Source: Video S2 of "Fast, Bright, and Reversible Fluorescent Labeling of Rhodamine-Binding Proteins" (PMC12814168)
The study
The authors engineer Rho-tag and SiR-tag, small proteins derived from a bacterial multidrug-binding protein, which bind unsubstituted rhodamine dyes without a covalent bond, and test them for imaging in cells and animals.

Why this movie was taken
It tests Rho-tag for super-resolution imaging of living cells. Living U2OS cells (human) carry Rho-tag fused to Sec61β, a marker of the endoplasmic reticulum, labelled with the dye TMR. Dye molecules come and go on the tag (live-cell PAINT). Single-molecule data were recorded at high density and each image was reconstructed with a neural network (DeepSTORM), so white marks where dye signal was placed by the reconstruction, not a direct camera picture. Single panel, grey scale. The printed clock runs from 00:00:00 to 08:18:96, read here as minutes:seconds:hundredths; the frame interval is not stated. Scale bar 2 µm.

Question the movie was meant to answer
What does the Sec61β-labelled structure look like in a living cell at this resolution, and what, if anything, happens to it and to its signal over the recording?

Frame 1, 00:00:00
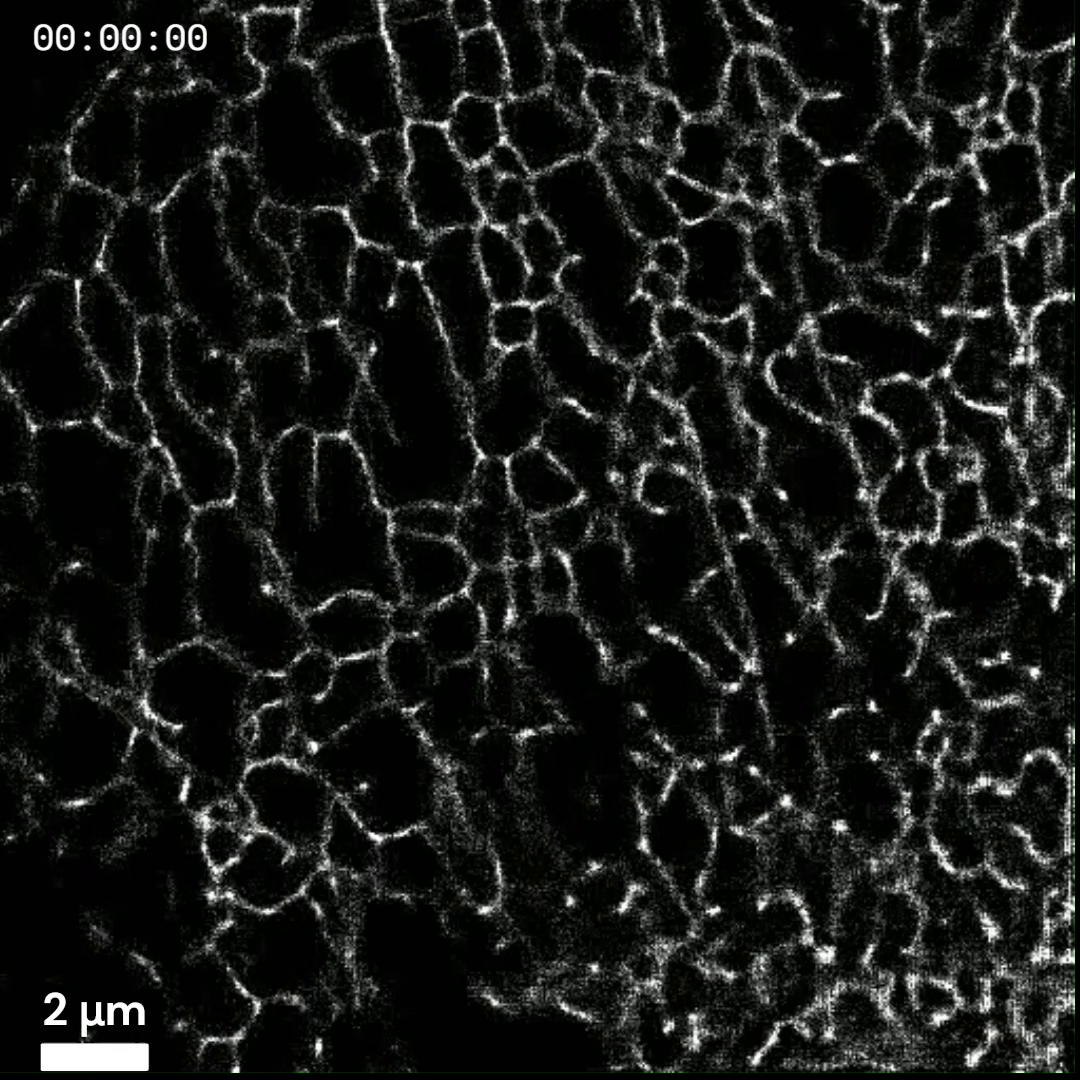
The endoplasmic reticulum of this living U2OS cell is spread as a flat web of membrane tubules, joined mostly at three-way junctions and enclosing polygons of cytosol from under half a micrometre to about 3 µm across. Sec61β, a small tail-anchored subunit of the protein translocation channel, spreads through ER membrane when expressed as a fusion, so here it traces the membrane rather than sites of translocation. From other work, reticulons and REEPs curve the tubules, atlastin fuses them at junctions, and motors and growing microtubules pull out new ones, so such networks rearrange within seconds. Many polygons here are elongated along a shared axis, probably following microtubules, and a few tubules end blindly inside a polygon, which may be growing or retracting tips.

Toward the lower right the web gives way to short arcs, bright points and haze. The cell is probably thicker there, with tubules passing through the focal plane, although dense membrane may also be reconstructed incompletely, so gaps need not be breaks.

TMR binds Rho-tag reversibly, so fresh dye can replace bleached dye. The recording asks whether that exchange keeps the ER visible for over eight minutes while it remodels; one frame cannot yet show either.

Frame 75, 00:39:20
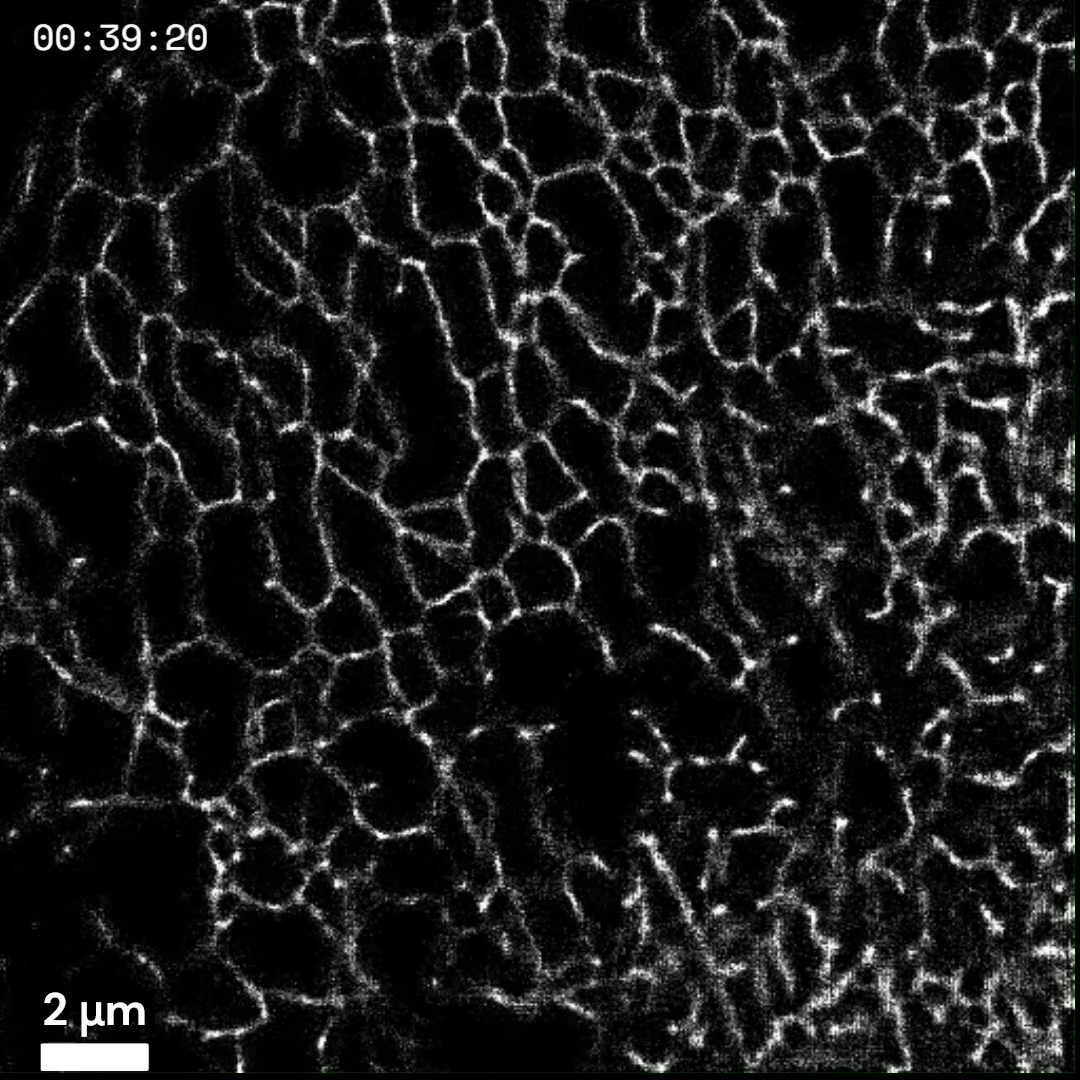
The ER keeps its overall web while individual tubules are remade within tens of seconds. Near the centre-left, the tubule that ended blindly inside a long polygon reaches the far side by about 16 s and splits it into two narrow ones. This supports the earlier guess that it was a growing tip. It was probably pulled by a motor or a growing microtubule and then fused, likely by atlastin.

Polygons are also lost: a ring about 0.7 µm wide near the middle has closed to a junction, as happens when junctions slide together and merge. Many neighbouring polygons keep their outlines, so turnover is local. Toward the thicker lower right, the straight wall of an oval polygon lengthens from about 2 to over 4 µm between 16 and 35 s while the polygon itself opens. A tubule extending past its old junction would explain this, although its far part may have moved into focus.

Tubules remain continuously traced, so TMR still supplies enough localizations after 39 s. That fits dye exchange, but it is too early to rule out slow loss, and reconstructed brightness is not a direct measure of dye.

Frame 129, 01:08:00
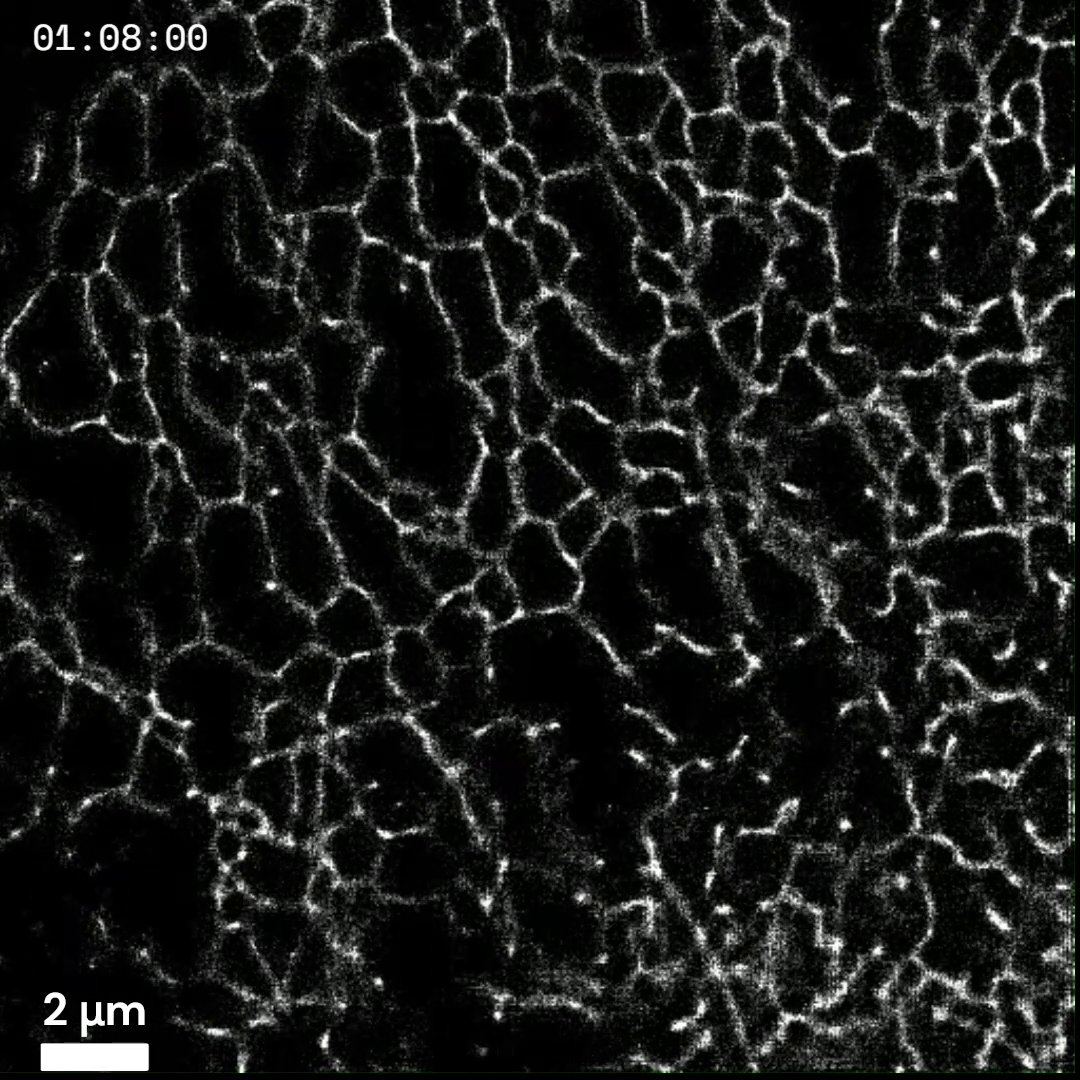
The ER keeps renewing its web by adding some tubules and losing others while most junctions hold their neighbours. In the lower left, two nearly parallel tubules cross a polygon from about 53 s and are still there at 68 s. Just below, an open oval polygon is now divided by tubules that converge on one junction. Toward the top left, a blind tubule inside a large polygon has been replaced by a fainter strand crossing it, probably through tip extension and fusion.

Elsewhere, polygons change shape without the web breaking. The long central polygon widens and rounds as its walls bow outward, while the small triangular polygon at its lower end shrinks into a blurred tangle. Membrane tension and junction sliding could do this, but motor pulling is also possible, and microtubules are not labelled.

The straight tubule in the thicker region persists for nearly 30 s, so it is a stable element. Tubules remain well traced, with no obvious signal loss.

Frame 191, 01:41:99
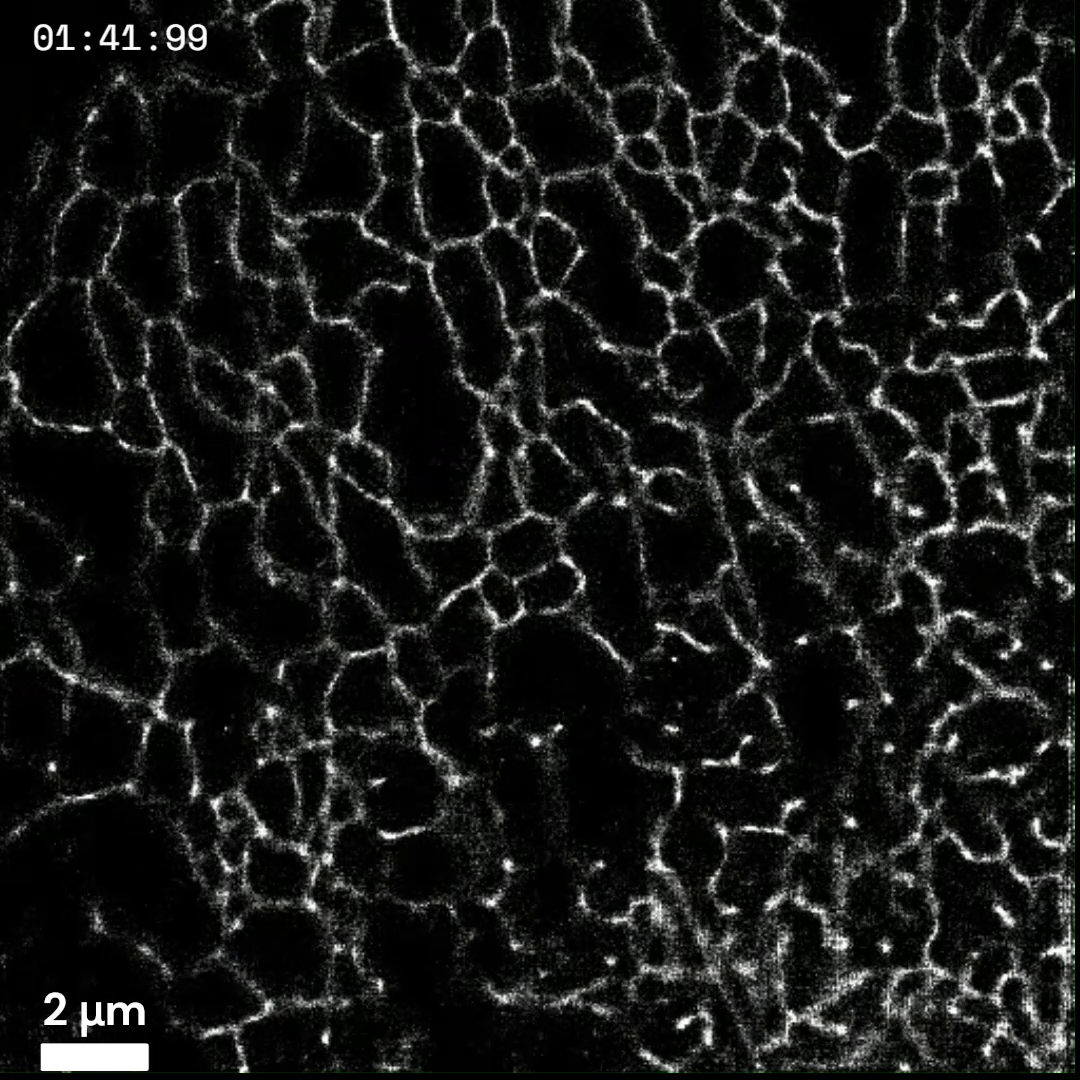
The ER is linking separate segments into closed polygons while dissolving some recent connections. In the thicker lower-right region, a faint strand extends from a tubule end after about 86 s, and by 102 s it curves round to meet a short segment below. Nearby, an isolated arc becomes continuous with a long tubule and bounds a new oval polygon. Tip growth and fusion could produce both, but so could tubules settling into the focal plane.

Just above, a hazy membrane band sharpens into a defined tubule by about 96 s; a fast-moving tubule, blurred in reconstruction, may have steadied, or a small sheet may have narrowed.

In the lower left, the tubules that had divided the oval polygon are lost within about 20 s, so not every connection is stabilised. The long central polygon's lower tangle resolves into one smooth rounded wall, consistent with junctions sliding and merging under tension.

The web is still well traced at 102 s, consistent with continued TMR exchange.

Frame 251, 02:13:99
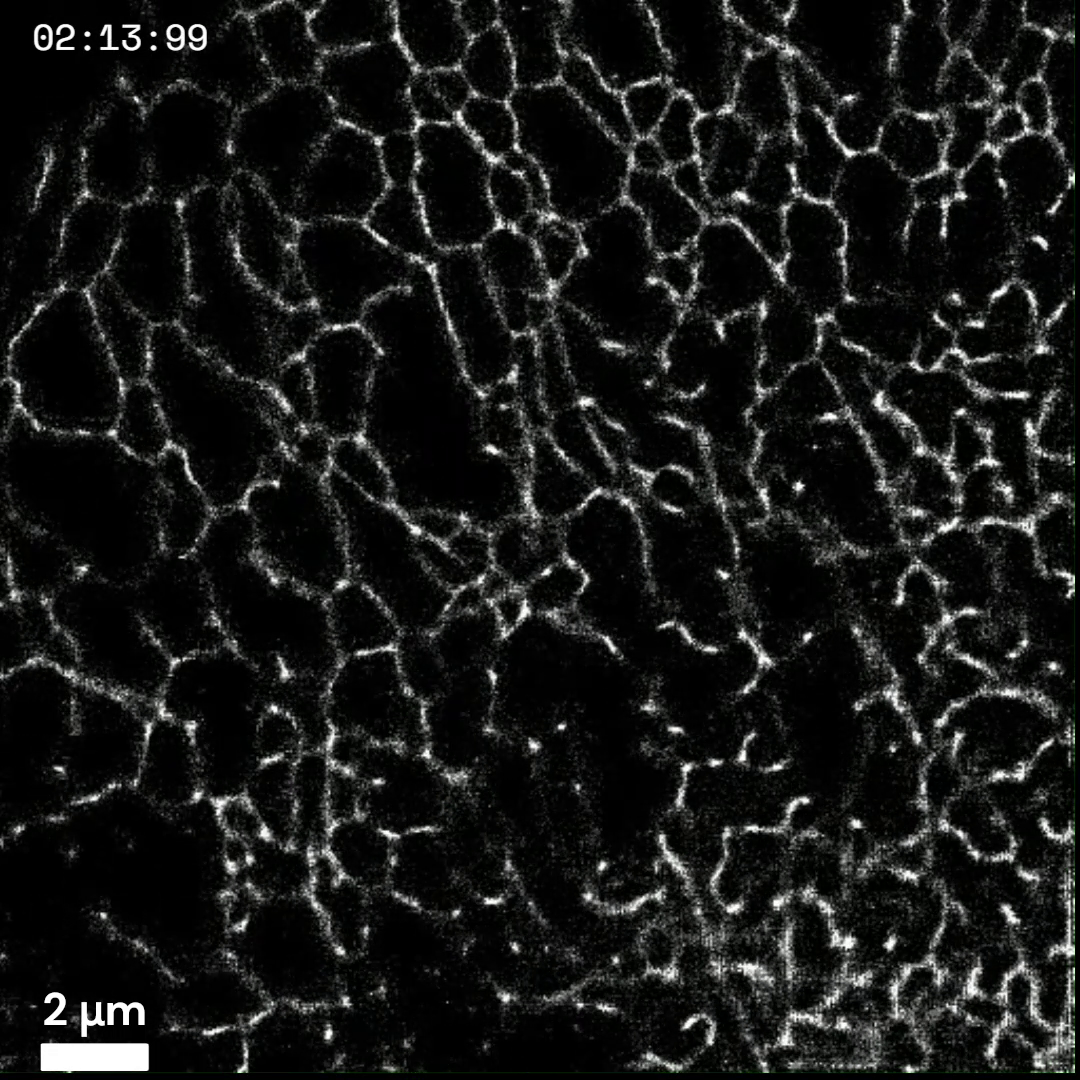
The ER is simplifying parts of its web, dropping tubules and fusing small polygons into larger ones, while it builds a new link elsewhere. On the left, the tangle of short tubules inside an elongated polygon resolves into one open polygon with a single diagonal wall, consistent with junctions sliding together to shorten total tubule length under tension. The long central polygon also loses much of its wall on one side, leaving a short stub and opening onto its neighbour; detachment and retraction would explain this.

In the thicker lower-right region, separate fragments become one oblique tubule that joins a vertical one by about 122 s and persists, so fusion is plausible, though settling into focus remains possible. The strand that had curved round to meet a short segment by 102 s fades after about 118 s, so that link was transient. Meanwhile, a ring about 0.8 µm wide right of centre survives.

Tubules remain traced at 134 s, still consistent with TMR exchange.

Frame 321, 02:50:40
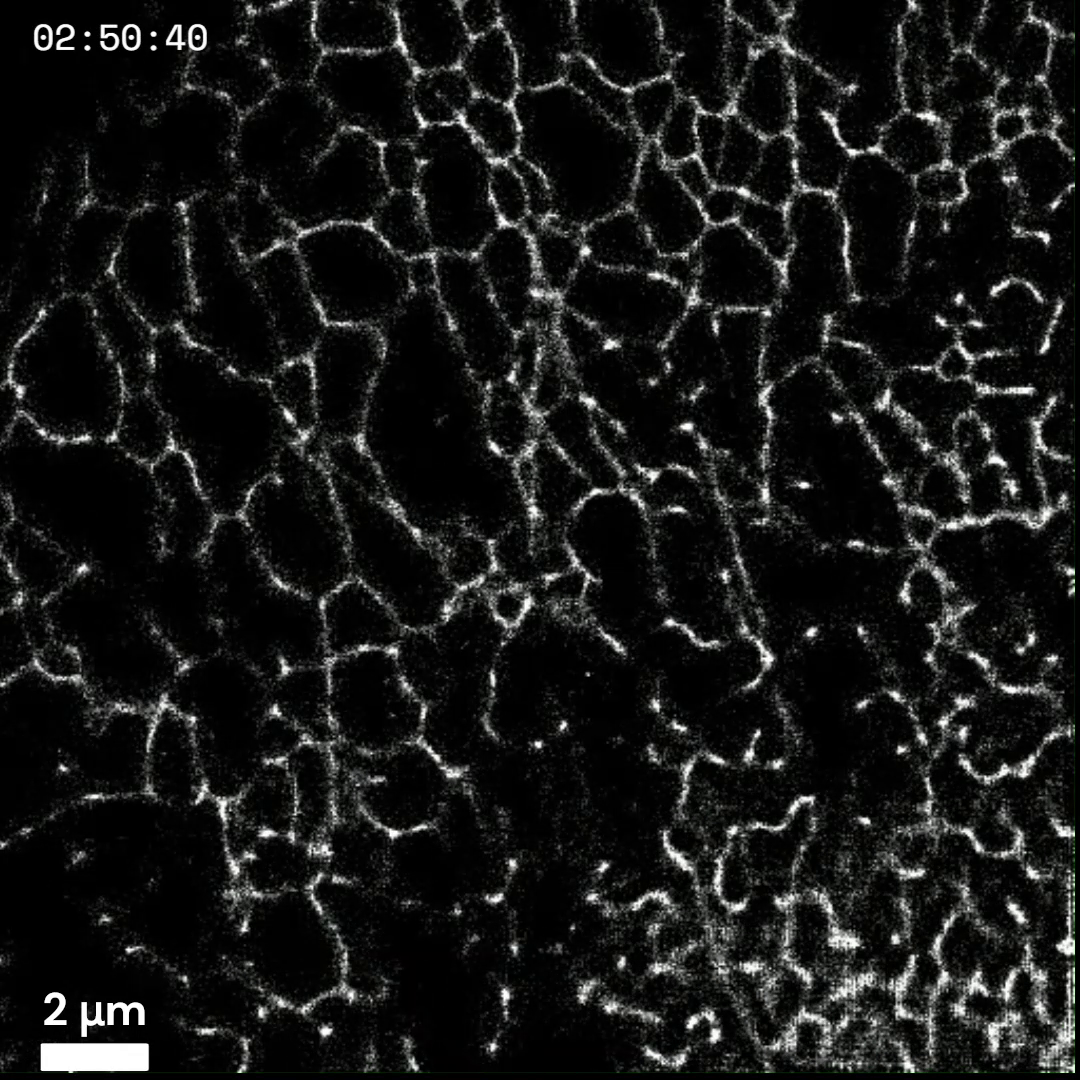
The ER is turning loose tubule ends into closed polygons while merging other small ones. Above the long central polygon, the blind stub noted at 134 s now meets the opposite wall, enclosing a rounded polygon beside it. In the lower left, a blind tubule extends to the strand below and closes a polygon about 2 µm tall, and right of centre a new tubule divides an open polygon. These changes fit tip extension followed by fusion, probably by atlastin.

The ring that had survived right of centre has opened, so its persistence was temporary. In the thicker lower right, a faint strand lengthens from about 145 s and meets a tubule end by 164 s, while a nearby broad arch fades late. Movement through focus could contribute to both.

Hazy membrane fills a narrow gap in the central bundle for many seconds, perhaps a small sheet or fast-moving tubules. The upper-left web is fainter, but well-traced tubules elsewhere argue against general dye loss.

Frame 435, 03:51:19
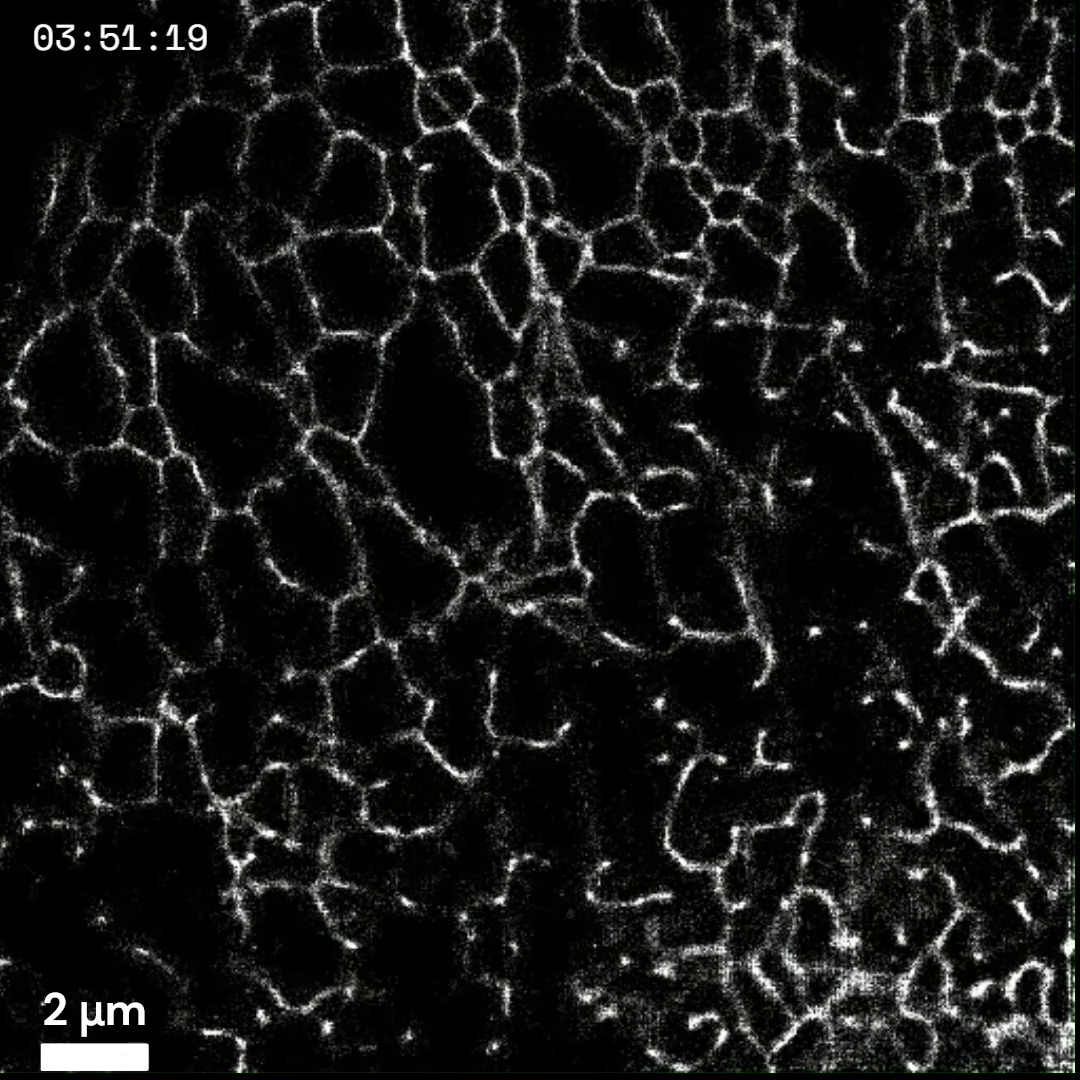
The ER is consolidating links while its remodelling slows. On the right side of the field, about 60% of the tubule length traced now lies where tubules ran a minute earlier, against about 40% over the first minute and 25% expected by chance. In the thicker lower-right region, a curved tubule meets the base of a neighbouring looped one by about 191 s and the junction holds to 231 s; just above, a blind tubule joins the long straight tubule by about 211 s. Their persistence favours fusion over brief overlap, though movement into focus remains possible.

Right of centre, a long vertical tubule shortens to a hooked stub and leaves its polygon open. Traced length there is now about half that at 68 s, so connections are being lost, through retraction or a move out of focus. Slower remodelling with fewer tubules would fit less new tubule growth, but nothing here reports its cause.

The rounded polygon above the long central one has lasted a minute. The small ring below it has given way to converging strands, and the hazy wedge in the central bundle persists, perhaps a small sheet or dense tubule cluster. The upper-left web is partly traced again, so its dimming was not wholly lasting. TMR exchange probably still supplies localizations.

